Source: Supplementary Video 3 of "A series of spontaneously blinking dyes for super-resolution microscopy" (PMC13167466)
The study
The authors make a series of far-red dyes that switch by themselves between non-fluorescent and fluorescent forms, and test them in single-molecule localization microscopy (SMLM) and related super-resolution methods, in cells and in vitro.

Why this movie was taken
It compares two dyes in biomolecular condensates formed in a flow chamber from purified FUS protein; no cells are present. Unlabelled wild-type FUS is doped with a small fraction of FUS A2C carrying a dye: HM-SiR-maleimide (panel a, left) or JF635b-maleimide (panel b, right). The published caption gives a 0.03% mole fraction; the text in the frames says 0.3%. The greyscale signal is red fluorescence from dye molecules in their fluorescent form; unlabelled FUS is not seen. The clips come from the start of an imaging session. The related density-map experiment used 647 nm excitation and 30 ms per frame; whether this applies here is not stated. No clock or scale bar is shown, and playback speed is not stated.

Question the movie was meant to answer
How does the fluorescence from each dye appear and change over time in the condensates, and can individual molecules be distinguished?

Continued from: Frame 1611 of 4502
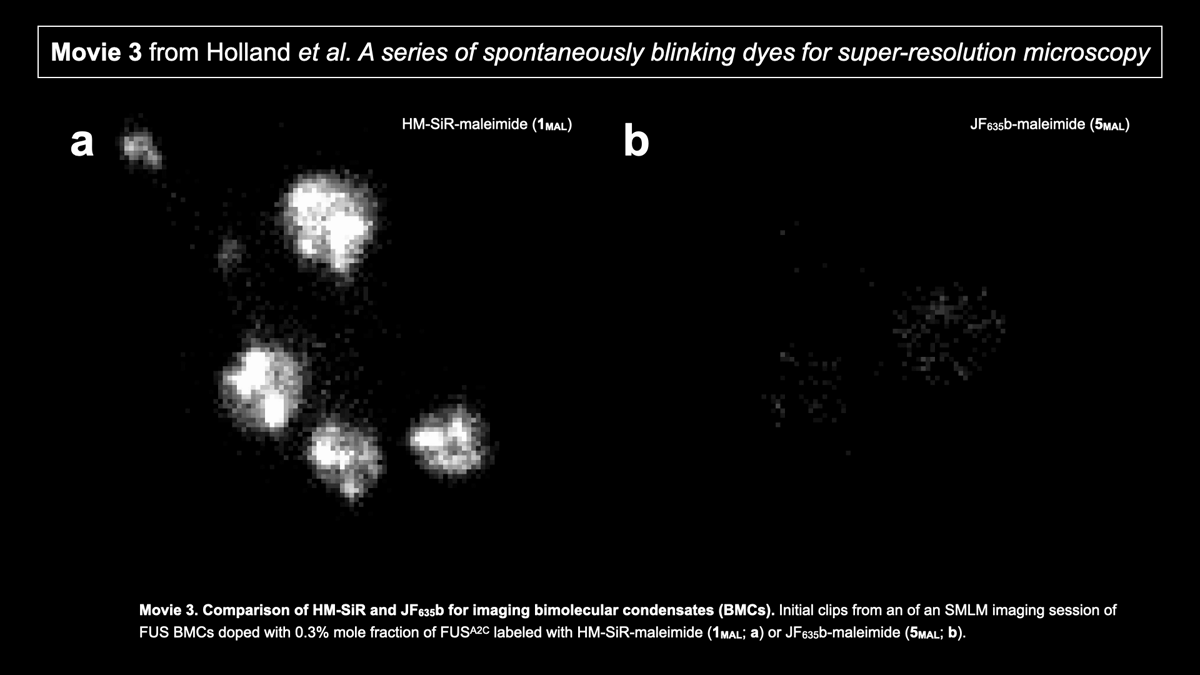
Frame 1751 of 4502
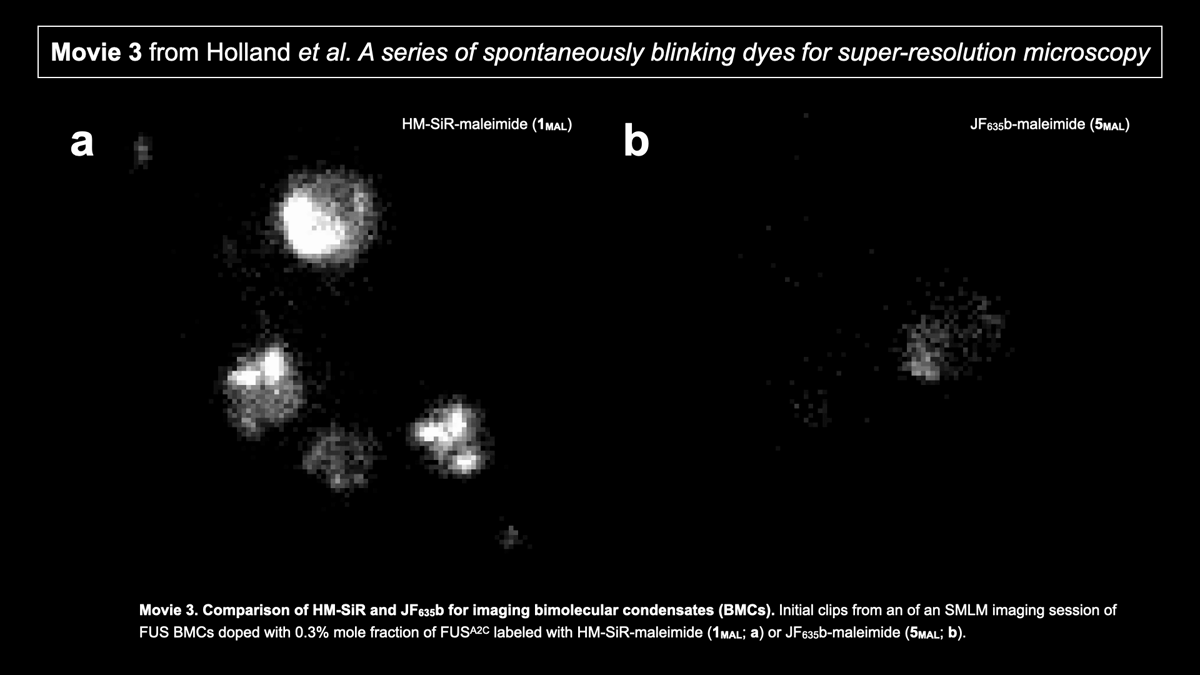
The HM-SiR-labelled FUS has come down to a level where few enough dyes emit for each droplet to fluctuate on its own. The lower-left droplet first refills until it is almost saturated, then falls to two small patches over a dim body. The smallest dims, regains bright spots, then fades to an even glow, while the right-hand one ends with three compact patches. Bleaching alone would not produce these reversals; reopening dyes, or emitting FUS moving into focus, probably do. The top droplet also rebrightens before its emission collects on one side, leaving a dim rim that shows the FUS body still extends there. Each patch could still hold several molecules.

The larger JF635b condensate gives an intense round spot on its flank, then spots stretched sideways, and ends with a diffuse glow low down; the smaller gives one intense compact spot. The stretched signals lie along one direction, with taller spots at right angles to it, as when optics make depth stretch a point, so they may be single FUS molecules out of focus rather than moving ones. The glow is a weaker candidate.

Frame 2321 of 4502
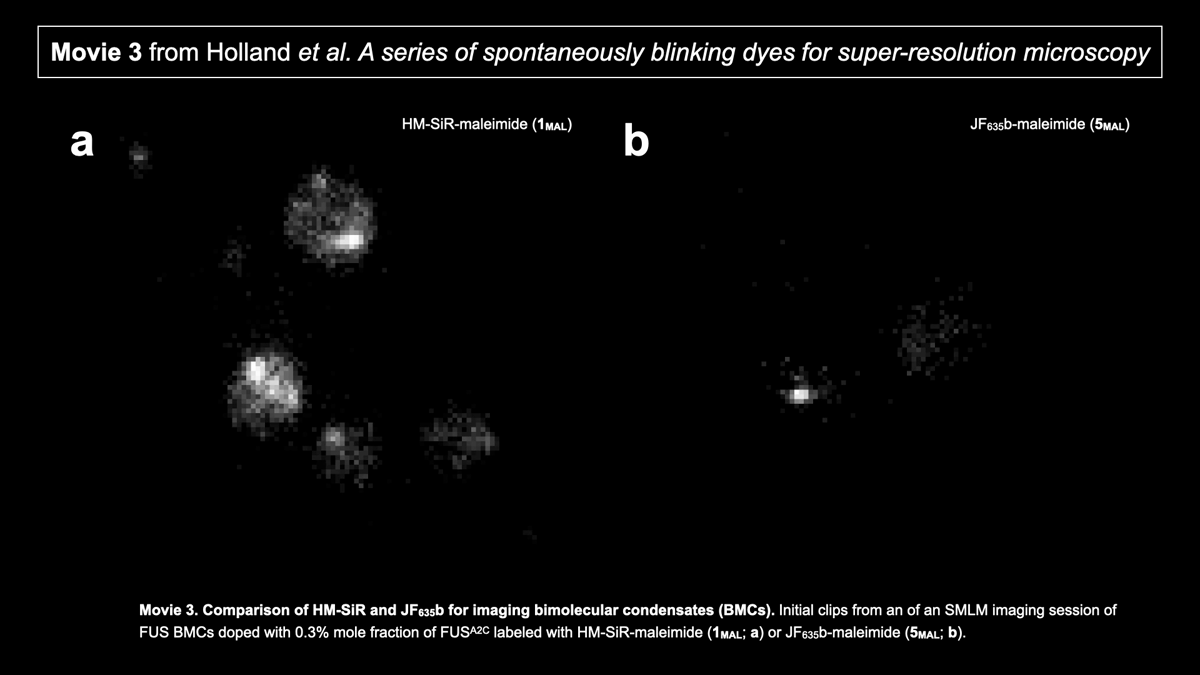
The HM-SiR-labelled FUS keeps switching droplet by droplet while its overall output roughly halves. The smallest droplet brightens strongly as the right-hand one fades; the right-hand one then partly recovers as the smallest dims. Such opposite swings argue against a shared change in illumination or focus and favour small numbers of dyes opening and closing independently in each droplet, with emitting FUS moving through the focal plane as an alternative. The lower-left droplet refills, then its bright patches rearrange repeatedly. By the end the smallest and right-hand droplets are faint, and the top one has lost its bright side, leaving a dim body with one compact patch at its lower edge. Bleaching probably lowers the ceiling, and HM-SiR is only now approaching separable emission.

JF635b emits in turn from separate sites: many around the larger condensate's rim, several in the smaller one, and repeatedly at the outlying place. Most are gone eight frames later, fitting sparse single-FUS emission. The outlying signal twice flashes intensely, then later lasts weakly over about thirty frames at slightly different positions, so that place is probably a small third FUS body with several labelled molecules rather than one dye.

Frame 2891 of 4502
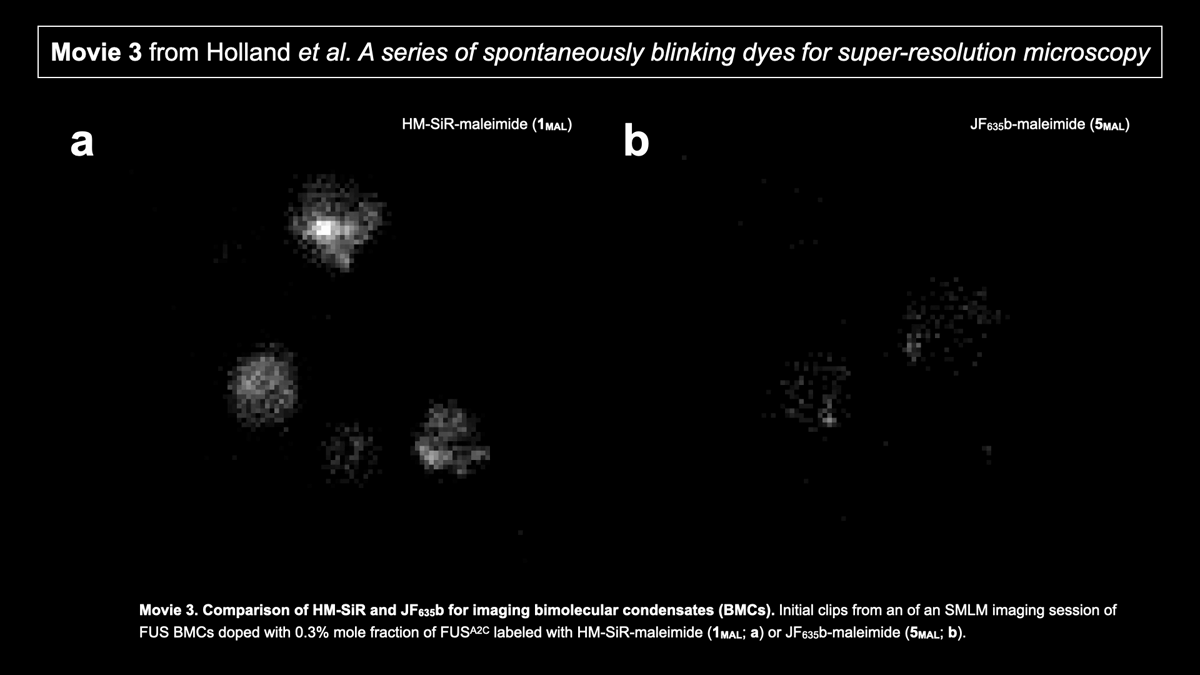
The HM-SiR-labelled FUS now seems closer to a noisy plateau, holding steady for some hundreds of frames before slipping lower: the smallest and lower-left droplets end dimmer, the right-hand one ends brighter and the top one regains a strong patch. The top droplet shows several separated patches, then two broad ones, dims, and brightens again at other sites, so dyes are probably still reopening, or emitting FUS is moving into focus. The smallest flares near its rim before fading to a faint body. The lower-left droplet loses its patches yet keeps an even glow, which could come from many weakly contributing molecules that are mobile or out of focus. A small site beside the top droplet flashes more than once. Patches are separating, but their breadth still suggests overlapping emitters.

The smaller JF635b condensate is unusually active, flashing at its sides, upper edge and interior, while the larger gives a run of intense spots, some round and some stretched. Few recur in the same place eight frames later. Late on, much of the larger condensate glows broadly twice, so several dyes, or some far out of focus, can still emit together. The sparse turn-taking favours individual FUS molecules, although closure, bleaching and escape from focus remain indistinguishable.

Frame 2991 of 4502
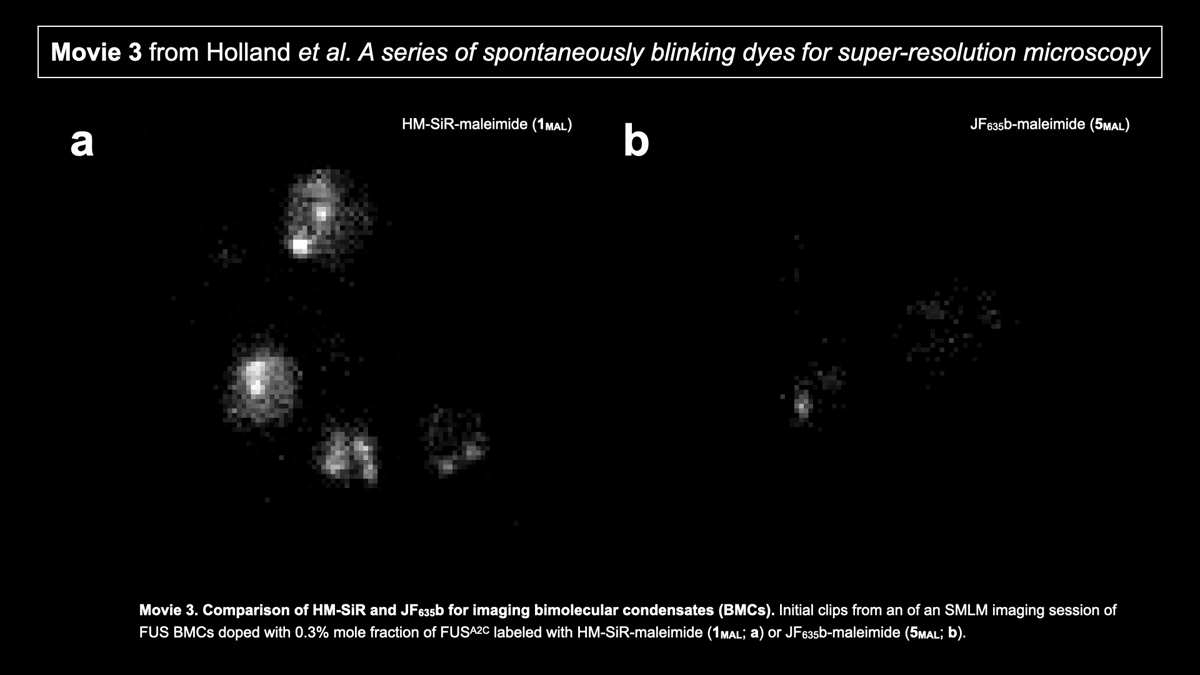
The HM-SiR-labelled FUS now sometimes emits sparsely enough for compact spots to stand out from a droplet's own glow, and without further overall loss, which supports the noisy plateau. The lower-left droplet goes from even glow to one intense edge spot, then to separate bright sites, and later to patches on other flanks. The smallest droplet, nearly dark at first, revives as several patches, fades to an even glow and revives again, while the right-hand one falls to a weak body. Dyes reopening, or emitting FUS entering focus, can explain these uncoordinated reversals. The top droplet loses its central patch, then ends with a compact spot at its lower edge. These spots are the best HM-SiR single-molecule candidates so far, but the surrounding glow implies other emitters underneath.

In JF635b, the larger condensate shows intense signals stretched sideways at its upper and then its lower edge, the latter followed by a more compact spot close by, then a tall spot elsewhere, before the smaller condensate lights up at its side. With less glow around them, these remain easier to separate. Stretching along just these two perpendicular directions fits single FUS molecules at different depths better than motion, though close neighbours remain possible.

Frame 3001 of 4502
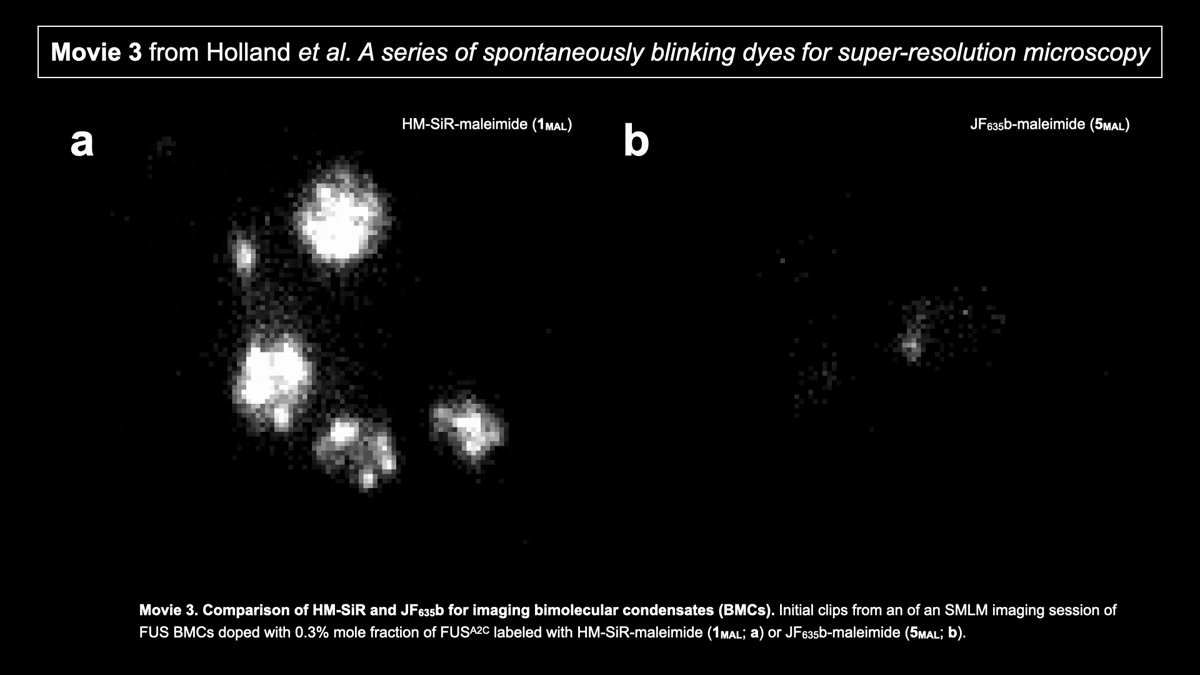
The abrupt revival of the HM-SiR droplets is probably another cut in the recording, not FUS or its dyes recovering within it. The top and lower-left droplets go from dim bodies with a few patches to near saturation within a few frames, the right-hand one brightens, and the small body beside the top droplet reappears. All shift together in the same direction as at the earlier jump and by a similar distance, adding to it. Two jumps about 1,500 frames apart point to clip boundaries, and offsets that add up point to successive clips. Within a clip the droplets barely move, so the unshown gaps were probably long, or the stage was moved.

Emission restarts lower than after the first cut: the smallest droplet already shows separate patches over a dim body, and the right-hand one is mottled. That fits a later clip in which dyes have recovered only partly during the gap, or been partly replaced by unbleached FUS.

The spot in the smaller JF635b condensate has gone dark, and a weak site appears on the larger one's flank. With no comparable surge, its emission stays sparse across the cut.

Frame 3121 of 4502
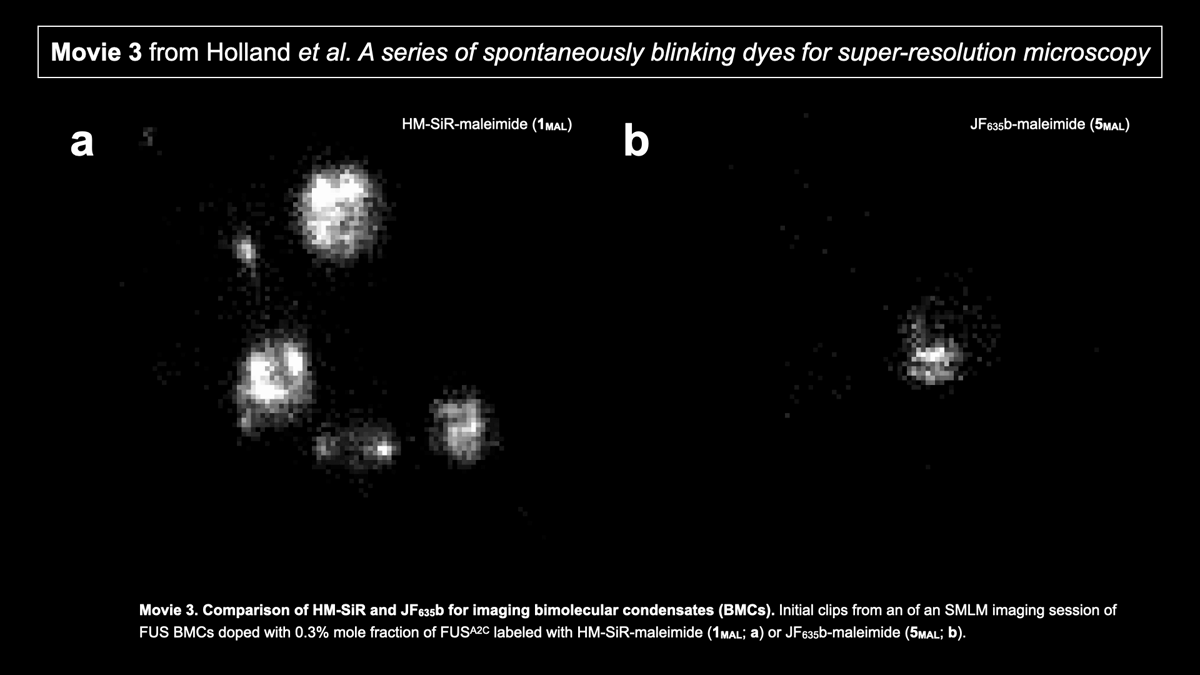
The HM-SiR-labelled FUS again loses simultaneous emitters soon after the cut, but the loss is uneven. The top droplet opens a dark interior gap, concentrates emission in its lower half, then ends mottled and more even. Because the gap refills, it marks missing open dyes rather than a hole in the FUS phase. The lower-left droplet stays largely saturated at first, then breaks into patches, and the right-hand one weakens. The smallest keeps a compact spot near one edge, which nearly vanishes late and then returns, as expected for a held dye or small cluster reopening, although a different molecule could occupy that site. The sequence of patches does not repeat that of the earlier clips, which argues against a replay and for a later clip.

JF635b emission moves from a weak flank site to an outlying compact spot, then to a spot inside the larger condensate with weaker ones near the smaller, and back to the larger one's flank, where one intense spot flares. The larger condensate finally brightens in a broad lower band, more likely several emitters or FUS out of focus than one stationary molecule in focus.

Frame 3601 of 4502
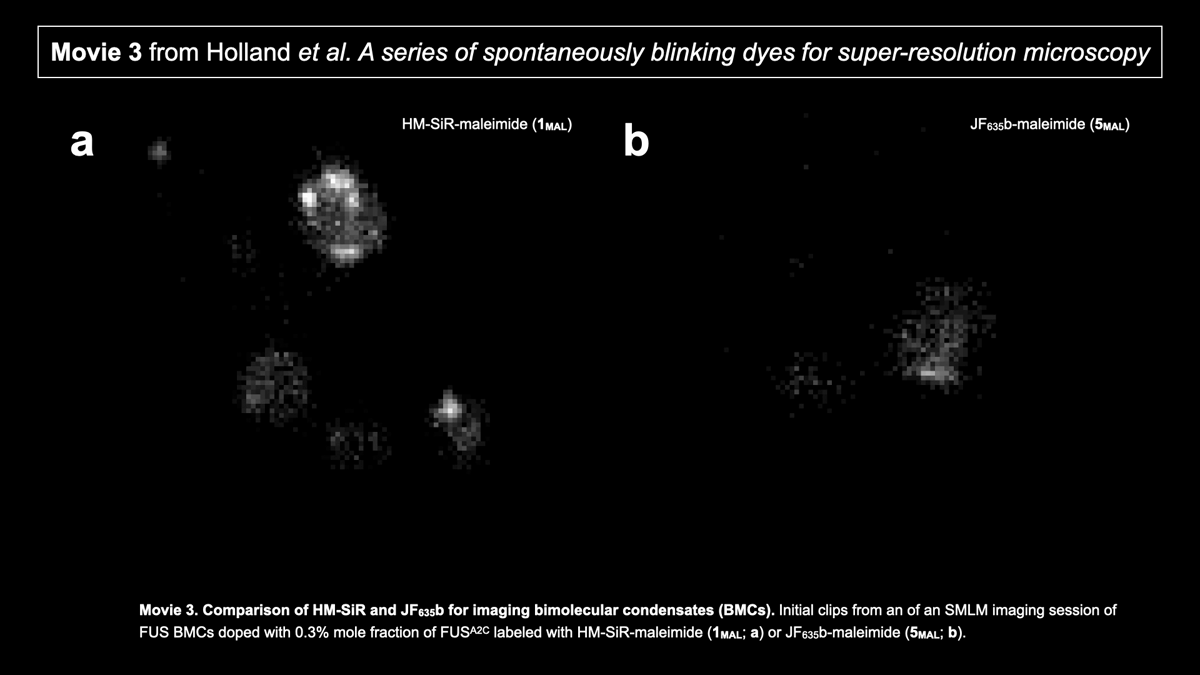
The HM-SiR droplets lose simultaneous emitters at different rates, probably through bleaching and dyes returning to their closed form. The lower-left droplet dims, relights at two sites, narrows to one intense compact spot, then to a weaker central one, and ends as an even glow. The top droplet stays broadly bright much longer before thinning to a few compact patches, mostly near its rim, over a dim body. That rim pattern could mean FUS held at the interface, but its interior was bright shortly before, so chance reopening is as likely. The right-hand droplet fades yet keeps a bright site at one upper edge in the last several frames, suggesting held FUS, a small cluster or repeated reopening. The small body beside the top droplet flares, nearly disappears, then flashes again at intervals.

JF635b's broad lower band returns weakly a few times before both condensates settle to fluctuating haze. Against that haze, intense compact spots appear now and then, in the smaller condensate early and at changing places in the larger, none seen again eight frames later. They are few but clear single-FUS candidates. The larger condensate ends with diffuse emission, strongest low down, consistent with moving or out-of-focus FUS.

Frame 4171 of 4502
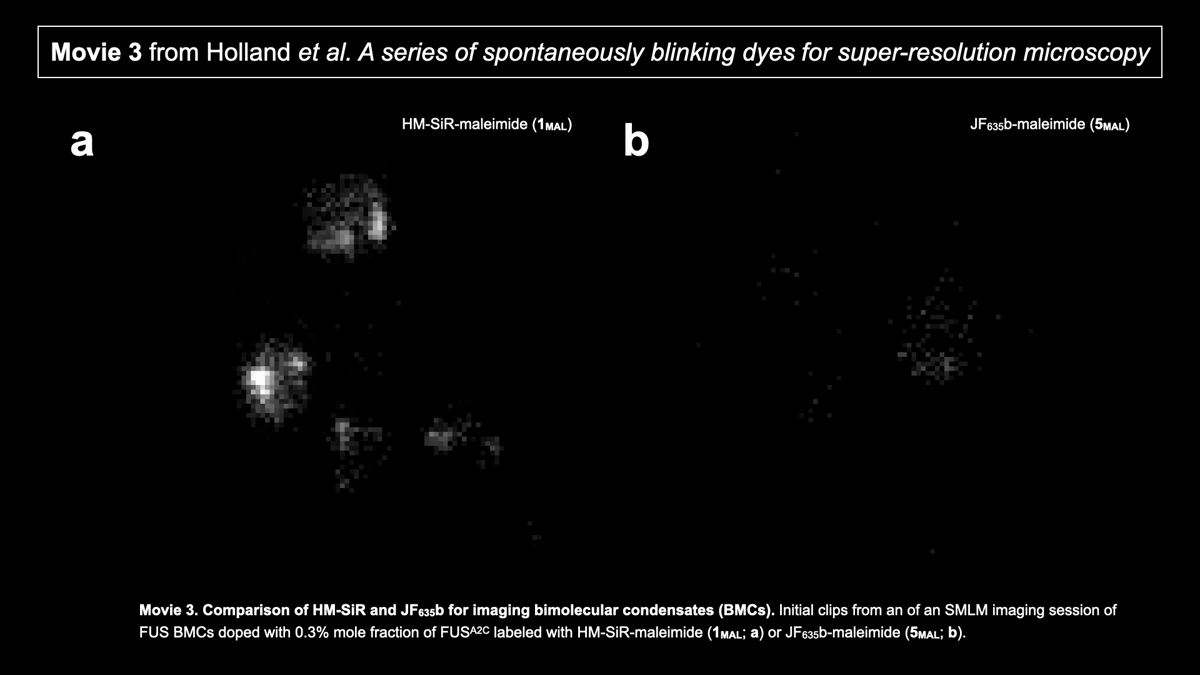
The HM-SiR-labelled FUS is back in the fluctuating regime, with each droplet's output set by whichever dyes are open. The top droplet trades its rim patches for one intense lower spot, fades to a faint body, then relights along its lower part and one side. That quick loss of the rim pattern favours chance reopening over FUS held at the interface. As the top droplet reaches its dimmest, the lower-left one flares, again arguing against a shared focus or illumination change. Its bright core recurs near one place in the last few frames, which could be held FUS, a small cluster or different dyes in turn. The smallest droplet revives and fades, and the right-hand one nearly vanishes before a weak return. Glow beneath most patches still prevents confident single-molecule assignment.

JF635b is busy for so late in the recording. The larger condensate gives intense spots at several places, once with much of its body alight, and the smaller one flashes too. The outlying place lights up several times at slightly different positions, as expected for a small body with more than one labelled FUS. Most spots are brief enough to be good single-FUS candidates; the broad glows are not. The larger condensate ends as faint haze.

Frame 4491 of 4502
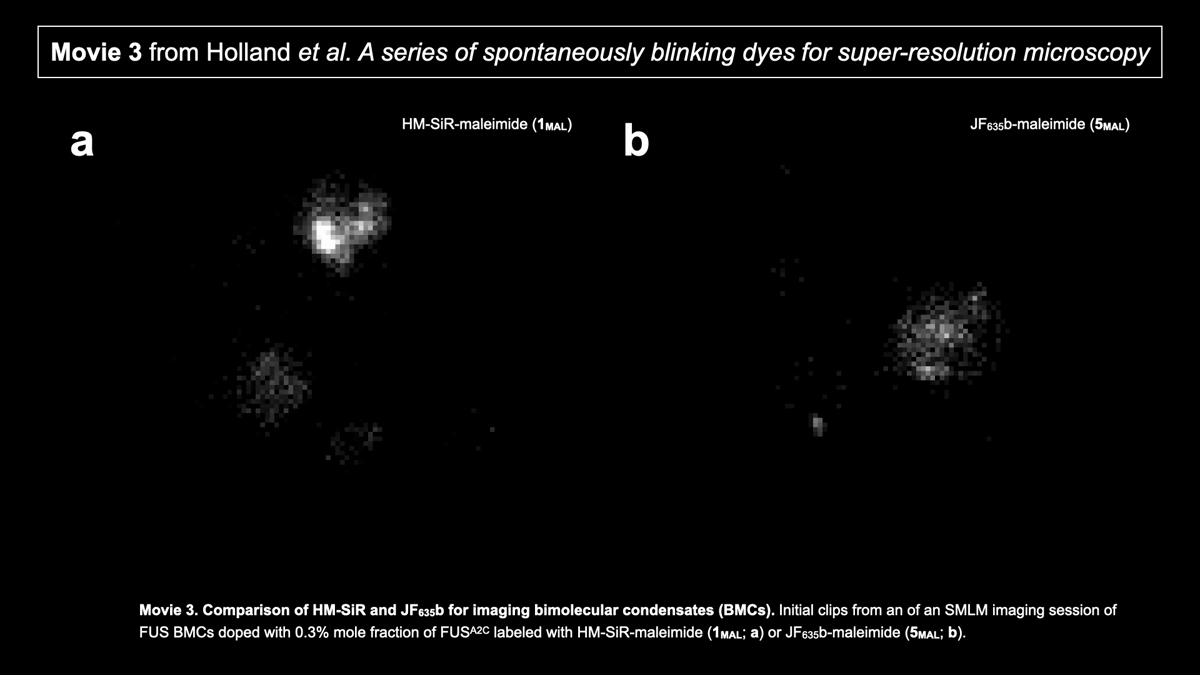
The HM-SiR-labelled FUS ends with few enough open dyes for separate sites to show, but rarely without other emitters around them. The lower-left droplet loses its bright core, lights up at three sites, narrows to one, dims, flares once more and then keeps only an even glow. This shifting weakens my suggestion that its recurring core was FUS held in place. The top droplet gains several compact spots, falls mostly to one, then flares again low on one side as its neighbours stay faint, which fits independent reopening or emitting FUS entering focus. The smallest droplet briefly shows three spots and then fades; the right-hand one nearly vanishes after a few compact flashes.

JF635b haze gives way to an intense signal, stretched sideways, on the larger condensate's lower flank, and later to two weaker ones at opposite sides; such stretching fits FUS out of focus, though several dyes are possible. The larger condensate ends broadly lit, so it too can have overlapping or far out-of-focus emitters, while a compact spot at the smaller one's lower edge is the better single-FUS candidate. Across the movie, JF635b more often isolates such candidates.

